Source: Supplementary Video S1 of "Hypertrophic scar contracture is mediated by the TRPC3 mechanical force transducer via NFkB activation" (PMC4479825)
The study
The authors ask how mechanical stretching affects skin fibroblasts, using human scar samples, stretched cultured cells and mouse wounds. They test the ion channel TRPC3, using NIH3T3 mouse fibroblasts infected with a retrovirus carrying TRPC3 and GFP, or the empty GFP vector as control.

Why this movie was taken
It belongs to a set of four live calcium recordings. Cells on a collagen-coated silicon chamber were loaded with Fluo4-AM (green, brighter when intracellular calcium rises) and filmed by fluorescence microscopy on a cell stretcher. GFP in the cells may add to the green signal. The stated repetitive protocol is 20% stretch at 20 cycles per minute, filmed for several minutes; another condition was a single stretch that was then held. The file's caption does not say which cells (control or TRPC3 overexpressing) or which stretch regime this is. Single panel; no clock or scale bar is visible in the supplied frames.

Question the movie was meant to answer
Does the calcium signal in these fibroblasts change during mechanical stretching, and if so, how over time?

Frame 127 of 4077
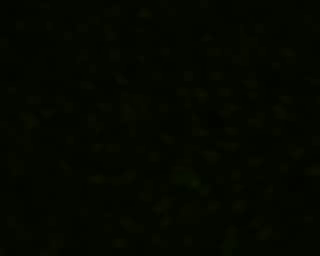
These NIH3T3 fibroblasts, attached to a collagen-coated silicone sheet, hold cytosolic calcium low, and they have probably just been through their first stretch. The cells stay almost fixed near the floor of their Fluo4 signal for about the first 60 frames, which gives a resting baseline. They then vanish together for about 60 frames and are now reappearing in the same arrangement, at about the same level. One cell in the lower middle is slightly brighter; more calcium, more dye or, if infected, more GFP could explain it.

In fibroblasts generally, pumps in the plasma membrane and endoplasmic reticulum keep resting calcium near 100 nM, more than ten-thousandfold below the level outside. Opening a channel therefore lets calcium rush in, where Fluo4 binds it and fluoresces more strongly. Integrins gripping the collagen pass substrate strain to the cytoskeleton and membrane, which can open stretch-activated channels directly or trigger release from stores. TRPC3 is a calcium-permeable channel gated by diacylglycerol. In patch-clamp tests membrane stretch alone did not open it (PMC6918743), so stretch more plausibly reaches it through phospholipase C or other partners.

The experiment asks whether strain turns this quiet state into a calcium rise, and whether it is brief, repeated or sustained. Whether these cells carry extra TRPC3 cannot be told here, and the dim, compressed image hides small differences.

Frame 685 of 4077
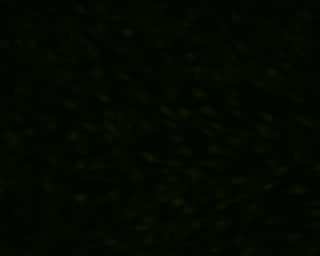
These fibroblasts are now being cyclically stretched, probably, and respond with little or no calcium. The whole population blurs out and returns five times, about every 112 frames, a regularity that a mechanical stretcher would impose. On some returns the sheet slides back by up to about a cell width along one axis, then stops, as expected when it recoils. The cells disappear for about 60 frames each time, most likely because extension moves the sheet out of focus; in companion recordings the total light hardly changes during such losses.

Between stretches the cells keep their starting spacing to within about 0.5%, so they are seen only near the relaxed state, and 20% strain is never seen directly. The population also creeps by about three cell widths, a drift of the sheet.

The typical cell's Fluo4 signal stays near its starting level. A few brighter cells gain up to about half, and the average rises by nearly a tenth. That could be a weak calcium entry in a minority of cells, although drift through uneven illumination or compression could contribute. There is no population-wide rise, and TRPC3's part is untested.

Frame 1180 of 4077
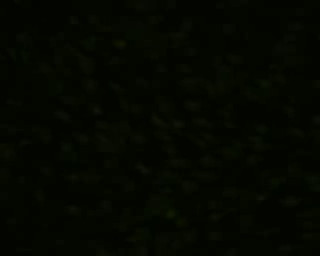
The fibroblasts go through four more probable stretch cycles without a sustained calcium rise. Four times the population blurs out and returns at about its former faint level with the same cells and neighbours, still at an interval of roughly 112 to 130 frames. Calcium cannot explain this, because resting Fluo4 and any GFP should keep the cells faintly visible, and cells rarely empty and refill in unison. As they vanish, an even glow remains for a moment after their outlines are lost, and on several returns the sheet slides back by about a cell width along one axis. Both fit a stretched sheet moving out of focus and recoiling.

Cells keep the same spacing on every return despite a slow shared drift, so each readable moment falls near the relaxed phase.

The small brightening in a minority of cells reaches its peak early in the interval, about a tenth above baseline on average, and is gone by the end although cycling continues. If it is calcium, entry faded or pumps and buffers caught up. A rise confined to the extended phase would be hidden, and TRPC3's contribution remains untested.

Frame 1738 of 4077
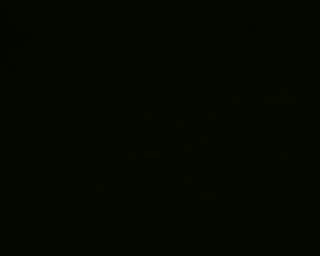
The fibroblasts keep calcium low while probable cyclic stretching continues. They are lost and regained three times and then disappear a fourth time as the interval closes. The rhythm has slowed to about 120 to 160 frames per cycle, mainly because the cells rest longer in view. Each return shows the same cells at about the same Fluo4 level, with no sustained rise; the few cells that had brightened earlier are near their starting levels again.

The final loss is therefore another extension phase rather than a fall in calcium or detachment. Resting cells have little calcium left to lose, and pumps would not clear every cell in step.

Spacing across the field is unchanged to within about 0.5% on every return, which is what cells seen only at the relaxed end of each cycle should show. Any calcium entering during extension, through TRPC3 or otherwise, is apparently cleared or buffered before it accumulates detectably, or is missed while the cells are unreadable.

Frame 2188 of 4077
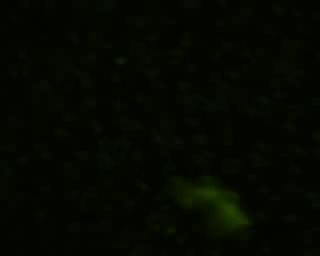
The attached fibroblasts still show no calcium rise through three more probable stretch cycles, and they are the same cells as before. Their pattern can be followed through each loss with spacing unchanged to within about 0.3%, so they have stayed attached and the sheet returns fully to its relaxed length.

A large bright body enters from the lower edge partway through and moves further in with each cycle. It is probably not a calcium response: it is many cell widths across, changes shape and passes over cells that stay faint, whereas an intercellular calcium wave would light successive cells in place. After the last return it swings about a quarter of the field one way, back and forth again with shrinking amplitude while the cells below hold still. That is how a floating clump would move in medium set sloshing by the stretch. Detached or dying cells are likely, since they lose calcium control and saturate Fluo4, though autofluorescent debris is possible.

One small cell stays brighter than its neighbours and can be traced back to the start of the recording, so dye, GFP or resting calcium is a better explanation than a new event. TRPC3 activity remains untested.

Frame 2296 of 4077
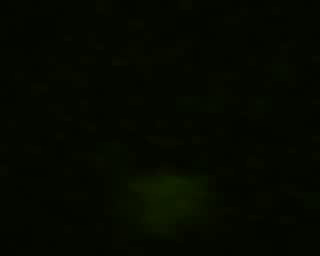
The attached fibroblasts still hold calcium low. Their faint pattern is steady at first, is lost for about 55 frames in another probable stretch, then partly returns with recognisable cells almost in place and their spacing unchanged.

The order of the loss shows what causes it. The cells have already disappeared while the clump above them still glows as a widened blur, and only then does the clump go too. Failing illumination would take the faint and the bright signals down together, so the sheet and then the whole scene moving out of focus fits better. Neither object's dimming is evidence of calcium clearance.

Before the stretch the clump bends into an arch and nearly stops swinging, as the medium calms. After it, the clump is back as a dim, smooth blur displaced by several cell widths, while the cells below have barely moved. This strengthens the floating-clump reading; it is probably flexible, aggregated dying cells or debris. The small brighter cell has faded with everything else on this blurred return, so a calcium fall cannot be claimed. TRPC3 activity remains untested.

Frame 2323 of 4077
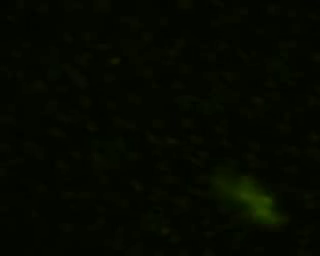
The attached fibroblasts still show no distinct calcium rise just after a probable stretch, while the bright body is swept back and forth above them. It crosses about a third of the field in a few frames, reaches the edge, swings back, then moves outward again, yet recognisable cells stay nearly in place. An intercellular calcium wave would not reverse like this without lighting the cells it crosses, which strengthens the reading of a floating or loosely tethered clump of dying cells or debris in moving medium.

The swing begins as the cells return to view and is already shrinking, so it is probably medium ringing after the sheet recoils, as after the previous cycle. The attached cells meanwhile slide by less than a cell width and settle, with fixed spacing, as expected at the relaxed end of the cycle.

Many more cells become distinct at the end, but the clump sharpens simultaneously, so refocusing or refreshed compression explains this better than calcium entry. A small cell that had nearly merged with its neighbours stands out again, so its earlier fading was probably not calcium clearance. TRPC3 activity remains untested.

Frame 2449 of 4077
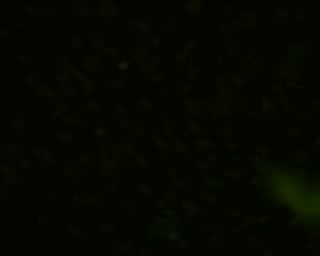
These fibroblasts still hold cytosolic calcium low: after another probable stretch they return at about the same faint Fluo4 level, with no rise or spreading wave. The small bright cell and one near the lower edge shift by the same amount, about a cell width, with their separation unchanged. Other recognisable cells move almost identically, so the sheet has come back to its relaxed length and is still sliding into place.

The large body first settles and sharpens into several bright lumps, which favours an aggregate of rounded, probably dying cells over a smooth fibre. As the stretch begins, the attached cells vanish first and the clump lingers briefly as a blur, again pointing to loss of focus rather than lost light or calcium clearance. It returns blurred and is quickly carried partly beyond the field edge, several times farther than the cells beneath, so the recoil has again set the medium moving. The small cell stays brighter than its neighbours, suggesting a lasting difference in dye, GFP or resting calcium rather than a pulse. None of this tests TRPC3 opening.

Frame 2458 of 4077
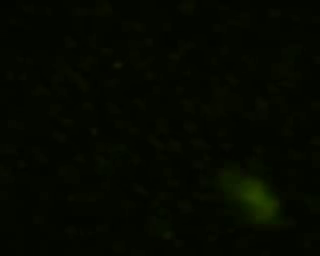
The attached fibroblasts still hold calcium low in the moments after recoil: over nine frames their Fluo4 signal shows no rise beyond flicker, even as the clump is swept back into view above them. Its leading edge travels several times as far as the cells, in the same direction, and it looks more compact and somewhat brighter. More of it is now inside the field and it has probably turned or moved closer to focus, so this is weak evidence for added calcium.

Cells across the whole field shift together by about a cell width, with spacing unchanged to within a few percent. The same brief slide along the same axis followed many of the earlier losses, so this is probably the sheet settling at the relaxed end of a stretch cycle while its medium sloshes. No calcium response is visible to this motion or to the flow. The preceding extension was hidden from view, so TRPC3's response to strain remains untested.

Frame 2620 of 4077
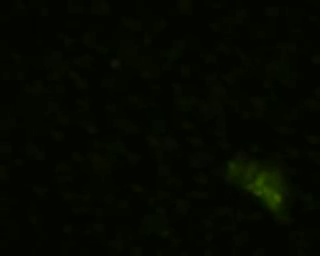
The attached fibroblasts still hold cytosolic calcium low and are probably resting in a pause between stretches. They have now stayed in view for about 175 frames, more than twice the usual stay of about 50 to 85, with no extension. They soften together and then sharpen again at about their earlier Fluo4 level, with no rise or spreading wave. Recognisable cells shift by less than a cell width and keep the spacing they had after earlier cycles, so the sheet is relaxed rather than held at 20% strain.

The clump has almost stopped travelling, so the surrounding medium has calmed without a new stretch to drive it. It broadens and dims as the cells soften, and finally resolves into distinct bright lumps as they sharpen. That sequence fits a slow focus change better than calcium being cleared and readmitted, and the lumps strengthen the reading of aggregated rounded cells, though textured debris is possible.

The brightening of the clump is thus not evidence of new calcium entry. A rest this long would have let a slow calcium build-up from earlier cycles show itself, and none does.

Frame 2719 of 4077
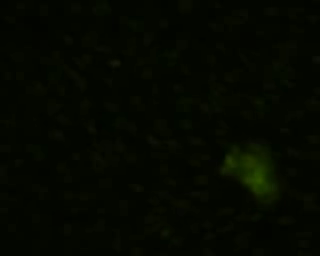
The attached fibroblasts are probably still at rest here, neither being stretched nor raising calcium. The small brighter cell, one near the lower edge and their recognisable neighbours stay almost exactly in place throughout, with no loss from view and no Fluo4 change beyond flicker. This rest extends the pause seen before: the stretcher has missed about one further cycle by the earlier rhythm. A constant 20% hold is unlikely, because the cells have the same spacing, to within about 0.3%, as after every earlier cycle.

The clump meanwhile drifts slowly by a few cell widths, one end moving farther than the other, so it is turning or folding. Its bright lumps gradually blur while its brightest parts dim little and the attached cells stay in focus, so it is probably tilting or lifting out of focus rather than clearing calcium, although slow dye loss from dying cells is possible. With no stretch to drive the medium, residual flow or a loose tether probably moves it. TRPC3 is not being tested during this rest.

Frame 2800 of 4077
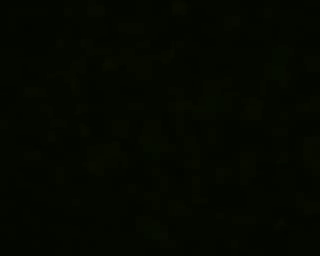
The attached fibroblasts have probably been stretched again after their long rest, and they return too blurred to show any calcium response. Cells and clump are lost almost at once, the field stays featureless for about 60 frames, as in earlier cycles, and then most cells reappear merged into a faint, coarse pattern. A dim patch lies near the former position of the small brighter cell, but too few neighbours are distinct to measure strain. Calcium clearance is a poor explanation, because these cells were already near their resting floor.

The clump reappears briefly as a smooth blur well inside the field and is gone seven frames later, while the faint cell pattern remains. Loss of light would not remove the brighter object and spare the dimmer one. As after earlier recoils, the sloshing medium has probably swept it past the field edge, though its exit is not seen. Its loss is not evidence of calcium clearance, and TRPC3 remains untested.

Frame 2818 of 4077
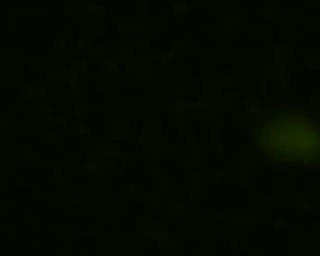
The attached fibroblasts give no readable calcium response here, while the clump returns above them, carried by medium still moving after the last probable stretch. It is absent at first, is well inside the field within a few frames, moves outward by roughly its own half-width, then nearly stops near the edge. Since it left the field just before, it must have turned back out of sight and is now swinging out again, the same damped to-and-fro seen after earlier recoils. A calcium rise in attached cells would stay with those cells, so this passing glow does not report stretch-activated entry. Its smooth, lump-free outline suggests that it is above focus, and its identity as the same clump is likely rather than proven.

The faint cell pattern barely changes, even as the clump reappears. It may be partly compression residue rather than live Fluo4 signal, so it cannot rule out small calcium changes, and TRPC3 remains untested.

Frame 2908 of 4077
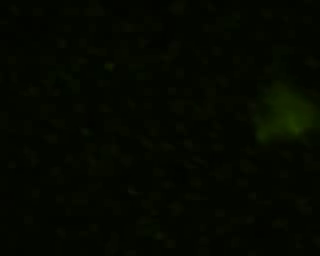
The attached fibroblasts show no identifiable calcium rise. They become distinct across the field over the first half of the interval, then hold a steady, faint Fluo4 level. The clump above them sharpens over the same period, so returning focus or a rebuilt compressed image explains this better than channel opening in every cell at once.

Once visible, one small brighter cell among the upper neighbours stays fixed, and other recognisable cells hold their places with the same spacing as before the last stretch. The cells have again stayed in view longer than the usual stay of about 50 to 85 frames, so this is probably a second pause at relaxed length rather than a constant hold. Several cells coincide with patches in the previous frame, so that pattern probably marked real cell positions, even if it was not live signal.

The clump goes from a smooth oval to an angular, two-lobed mass and extends slowly without sweeping away. It is probably turning or unfolding in calmer medium. Its brightening is not evidence of calcium entry, and TRPC3 remains untested.

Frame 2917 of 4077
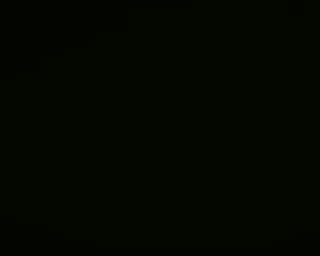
The attached fibroblasts give no sign of raising calcium before another stretch probably takes them out of view. Over the first few frames, recognisable cells shift together by only a fraction of a cell width, along the same axis on which the sheet slid back after earlier cycles, as would fit the start of an extension. Their Fluo4 signal stays faint. The clump barely travels but resolves into several bright lumps around a dimmer centre. This is probably improving focus, and it again fits aggregated rounded cells better than a calcium surge.

Within the next several frames, cells and clump all disappear. If playback is near real time, this takes about 0.2 seconds. Calcium clearance in fibroblasts usually takes seconds, and it would not erase GFP or dying cells whose calcium control has failed. A weak, even glow remains, slightly darker toward one corner, so focus is lost before light. The same sequence has opened the earlier cycles. Strain and calcium are unreadable while the sheet is extended, so TRPC3 remains untested.

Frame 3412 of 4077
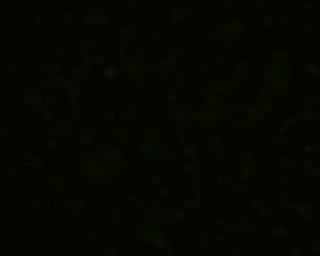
The attached fibroblasts come through this extension and two more probable stretches still on their sheet and still holding calcium low. Three times they reappear in the same arrangement, with no rise or spreading wave; their average Fluo4 signal is about a fifth below its early level, which bleaching or dye loss would explain. The small brighter cell stands out throughout, more consistent with a lasting difference in dye, GFP or resting calcium than with a pulse.

The cells shift together by about a cell width, then partly return. Their spacing, both along and across that shift, stays within about 0.3%, so each return is to relaxed length. Two of the stays in view last about 130 frames, roughly twice the early ones, so the stretcher now pauses between some cycles.

The clump is seen blurred near the edge at the first return and is gone seven frames later while attached cells are clear. Medium moved by the recoil has probably carried it away. By the end most cells have blurred into a coarse pattern without vanishing, a slow focus change and weak evidence for calcium clearance. TRPC3 remains untested.

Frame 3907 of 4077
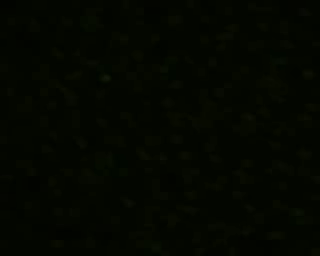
The attached fibroblasts still hold calcium low, with no lasting rise this late in the recording, despite three more probable stretches. Their Fluo4 signal sharpens across the whole field, then vanishes and returns three times at about the same faint level. This recovery makes the preceding blur even less likely to be calcium clearance, and restored focus or image detail explains the sharpening better than simultaneous channel opening. The small brighter cell looks stronger midway, but its neighbours also become clearer, so it gives no separate evidence of a pulse.

Recognisable cells shift together by less than a cell width and keep their spacing to within about 0.3%, both across and along the field. They are therefore seen only at the relaxed end of each cycle, and the strained phase stays hidden while the cells are unreadable.

A slow, sustained calcium build-up should have outlasted each extension; a brief one need not have. The clump stays away. Low channel activity or effective clearance would both fit, and without knowing whether these cells carry extra TRPC3 the channel remains untested.

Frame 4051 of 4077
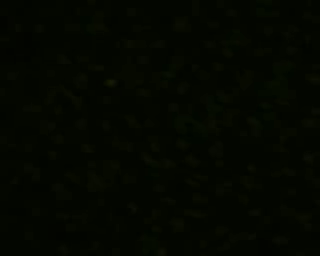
The attached fibroblasts are still holding calcium low as the recording nears its end, after one more probable stretch. They vanish for about 60 frames and return with no rise or spreading wave in their Fluo4 signal beyond flicker. The small brighter cell remains distinct without brightening progressively, again favouring a lasting difference in dye, GFP or resting calcium over a pulse.

Across the loss the cells shift together by about half a cell width, then almost stop. The spacing between the brighter cell and one near the lower edge stays within about 1%, so the sheet has again come back to its relaxed length. The last readable moments look alike because the cells are resting between stretches, as in each earlier cycle, not because stretching has ended or is being held.

After 27 such cycles the typical cell's signal is about a fifth lower than at the start, so repeated stretching has not built up calcium in these cells. A brief rise during each extension, cleared before the cells come back into focus, could still be missed. Low calcium here therefore does not show that TRPC3 is insensitive to stretch.

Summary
Fibroblasts keep cytosolic calcium low by pumping it out of the cell and into stores. Stretch can let calcium in through mechanically sensitive channels, possibly including TRPC3 acting downstream of other sensors (patch stretch alone did not open it, PMC6918743), and Fluo4 would then brighten. Here the cells rest for about 60 frames and then vanish and return 27 times, about every 112 frames at first and 120 to 160 later, with longer pauses from about frame 2444. This is probably cyclic stretching that takes the sheet out of focus while extended. On many returns the sheet slides back along one axis, and its spacing then matches the starting spacing within about 0.5%. In companion recordings total light hardly changes during such losses, so light failure and calcium clearance are poor explanations. The typical cell's signal stays near its floor, apart from a small, temporary brightening around frames 350 to 970, and ends about a fifth lower, probably by bleaching or dye loss. From about frame 1891 to 2983 a large bright body, probably a clump of detached, dying cells, swings above the cells after each recoil and then leaves. At the stated 20 cycles per minute, 27 cycles would take about 80 seconds plus pauses; the file's frame rate is not known.

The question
During probable repetitive stretching, these fibroblasts show no sustained population-wide calcium rise. Followed cell by cell between stretches, the average brightens by about a tenth over the first eight or so cycles, a few cells by about half, and this is gone by frame 1163. It may be a weak calcium response, but drift through uneven illumination and compression could contribute. The method can detect a response: in the companion Video S2, with the same kind of repeated losses, the typical cell's signal roughly doubles. Brightening of the clump is not a response of attached fibroblasts. Strain itself was never seen, and brief rises confined to extension would be hidden. The caption does not identify the cells. Weak response here and a strong one in S2 would fit control and TRPC3 cells respectively, but that is a guess, and differences in dye or GFP could contribute.

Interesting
1. The floating clump resolves into bright lumps (frame 2620), suggesting aggregated rounded cells, and a similar bright body crosses Video S2. Stretch or handling may have detached and killed some fibroblasts, and dying cells can release ATP that alters calcium in neighbours, though none responded visibly. I am moderately sure it is cellular and unsure of its cause. Propidium iodide and annexin V, with unstretched controls, would test this.

2. One small attached cell stays brighter than most neighbours and can be traced from the first frames to the end. Its signal above background rises by roughly 40% while its neighbours dim. It also drifts from the edge of the field toward the middle, where illumination may be stronger. It could carry more GFP or dye, or have rising resting calcium. A red ratiometric or lifetime calcium indicator, with GFP imaged separately, would distinguish these.

3. The attached cells show no visible calcium response while medium sweeps the clump back and forth after recoil (around frames 2164, 2297 and 2444). They may be insensitive to this weak flow, but I am not confident, because dye responsiveness of these cells is unproven. Controlled shear without stretch, followed by ATP and ionomycin as positive controls, would test it.

